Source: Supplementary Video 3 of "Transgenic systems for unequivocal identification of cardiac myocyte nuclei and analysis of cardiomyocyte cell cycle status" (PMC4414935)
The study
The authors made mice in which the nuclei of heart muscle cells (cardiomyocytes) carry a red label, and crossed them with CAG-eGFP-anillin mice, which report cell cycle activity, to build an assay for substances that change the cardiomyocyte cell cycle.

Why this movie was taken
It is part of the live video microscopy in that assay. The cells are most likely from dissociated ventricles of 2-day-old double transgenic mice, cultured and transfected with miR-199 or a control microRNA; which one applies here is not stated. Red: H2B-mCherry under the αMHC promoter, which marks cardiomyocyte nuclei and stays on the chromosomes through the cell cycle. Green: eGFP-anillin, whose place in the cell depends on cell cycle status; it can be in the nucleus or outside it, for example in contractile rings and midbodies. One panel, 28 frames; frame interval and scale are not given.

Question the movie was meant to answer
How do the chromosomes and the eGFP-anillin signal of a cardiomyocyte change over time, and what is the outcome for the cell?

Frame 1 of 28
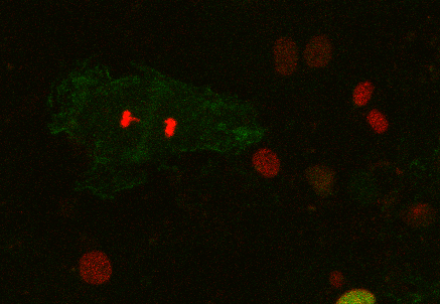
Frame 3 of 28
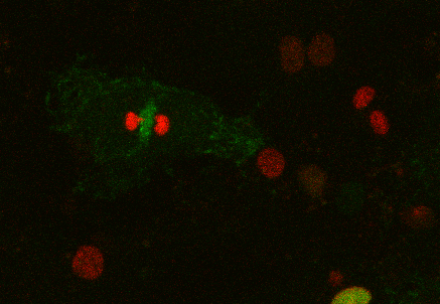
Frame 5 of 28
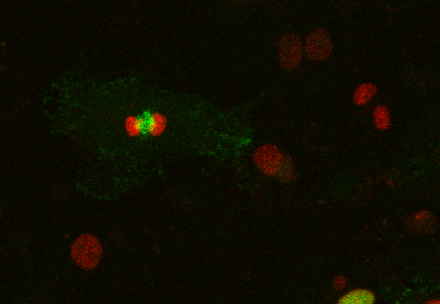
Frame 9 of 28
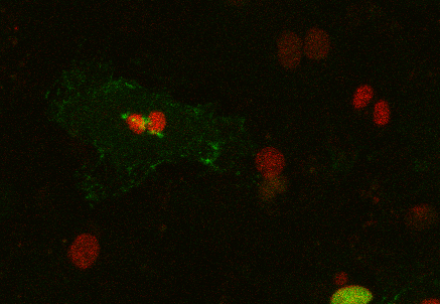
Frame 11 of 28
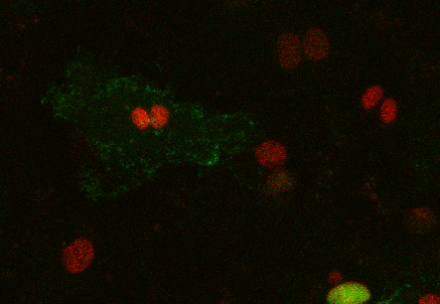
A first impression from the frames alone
The anillin band pulls in from the cell's sides while the margins do not follow. Seen: in frame 2 the eGFP-anillin band spans nearly the whole cell body. By frames 3-5 it has shortened to about the size of a nucleus and brightened, yet the labelled margins beside it show no matching furrow. Known: a membrane-anchored ring should draw the margin in with it. Inference: the actomyosin scaffold probably slid off or tore from the lateral membrane and collapsed inward. That would be failure by loss of anchorage, not by failure to assemble or contract. A ring closing only in the thick central part of a flat cell, or an unlabelled furrow, remains possible.

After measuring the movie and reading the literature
Division band collapses inward without visibly pinching the cell
In one heart muscle cell that ends with two nuclei, the band of anillin that should pinch the cell in two shrinks to a clump between the nuclei while the cell's outline beside it stays wide, unlike in two other filmed cells where the outline narrows as the band ends move in.

The test that would settle the cause, a membrane dye with z-stacks, was not made, and one of my measures failed its control. Automatic notch depth did not find the visible furrows of movies 2 and 4, so it cannot show that this cell lacks one. A plainer measure, cell width along the equator, does pass.

A dividing cell normally closes an anillin-rich ring fixed to its membrane, and its edge comes in with the ring. In this cardiomyocyte, a stripe crosses the thick body in frame 2 and is a clump between the daughter nuclei by frame 5. Its length falls from 85 to 34 px. Cell width there is 91.5, 87, 89.5 and 87 px over the same four frames. By the same rule, movie 4 closes from 74.5 to 24.5 px and movie 2 from 60 to 33 px. The gap between band end and cell edge grows from 4 and 9.5 px to 26 and 40.5 px. The upper margin does retract about 9 px, but about equally alongside. Against this reading, at a stricter threshold the width drops to 57.5 px in frame 5, and the lower strip dims, so thinning in depth is possible. The sister nuclei meanwhile come together and remain neighbours to the end.

Thus the first reader's observation holds, in 1 of 1 cell here and in 0 of 2 in the other movies. In movies 2 and 4 anillin peaks at the two edges that move in. Movie 4 is nevertheless called binucleation by the authors, so this collapse is not required for binucleation.

The proposed cause, loss of anchorage, is the best fit at about 45% but is untested. Anillin gathers at the centre, about 2.3-fold, while the cell's total falls about 6%; yet signal also about doubles in the furrowing cells, so the gain does not tell sliding from recruitment. A leftover peak on the margin is only slight in frame 3 and clearer in frame 4. A recruitment zone narrowing to the midzone, or a furrow closing in depth, would look similar. Tearing is not supported. A chromatin tail towards the equator in frames 1-4 may contribute.

The source paper reports only the outcome; Figure 8 does not show this collapse. The nearest paper I opened describes binucleating hepatocytes that keep anillin at the midbody as the membrane lets go. The title of Leone et al. 2018, unopened, already names defective ring anchorage in cardiomyocyte binucleation. What may remain new is this live time course, in one cell.

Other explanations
(1) Recruitment zone narrowing to the midzone without mechanical pull (28%): for, centre-peaked band and fading ends with signal gathering centrally; against, orderly shortening from both ends while nuclei approach, neither decisive. (2) Furrow closing in depth (top-down or in the thick centre) with thin margins left behind, then regressing (22%): for, flat cell, no membrane label, midbody-like clump, lower equatorial strip dims (bg+11 width 88 to 57.5 px; lower strip below its left flank in frames 6-8); against, upper strip equals its flanks in frame 5 and nuclei converge. Not excluded. (3) Chromatin in the cleavage plane as main cause (about 4%; may co-exist): a tail points from the left daughter to the equator in frames 1-4; movie 4 also shows extra chromatin pieces. No test links it to the margins. (4) Imaging artefact (about 1%): saturation, duplicates and drift checked; whole-cell green falls only about 6% over frames 2-5.

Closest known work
Nearest opened: PMC11090133 (passages), binucleating human hepatocytes: anillin stays at the midbody while the membrane detaches. Same: anillin-membrane uncoupling as a route to two nuclei. Different: another cell type, the furrow ingresses fully first, membrane labelled, fixed staining for anillin. It also states that rodent cardiomyocyte ingression is 'slow or absent' with aberrant RhoA, IQGAP3 and anillin. Nearest overall, NOT opened (not found in PMC search): Leone, Musa & Engel 2018, Cardiovasc Res, title read in that paper's references: cardiomyocyte binucleation with 'defective actomyosin ring anchorage and cleavage furrow ingression'. Same cell type, outcome and proposed fault; I cannot say if it shows this collapse. Engel et al. 2006: not opened. PMC5230765 and PMC5673306: abstracts seen only. PMC3758542: opened, keywords gave no match; abstract seen. Left as possibly new: the live time course of an anillin band gathering inward with the outline unpinched, in one cell.

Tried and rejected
Automatic notch depth: failed its positive control on movies 2 and 4 and was unstable on the lower margin, so not used as evidence. Width ratio equator/nuclei: too noisy. My earlier argument that the 2.3-fold signal gain counts against a simple slide is withdrawn as a distinguishing test: similar gains occur in the two furrowing cells. The frame 3 residual spot as proof of detachment: weak. Integrated excess after frame 8: unreliable because bright cortex enters the flank strips. Supplement 5 could not be opened.

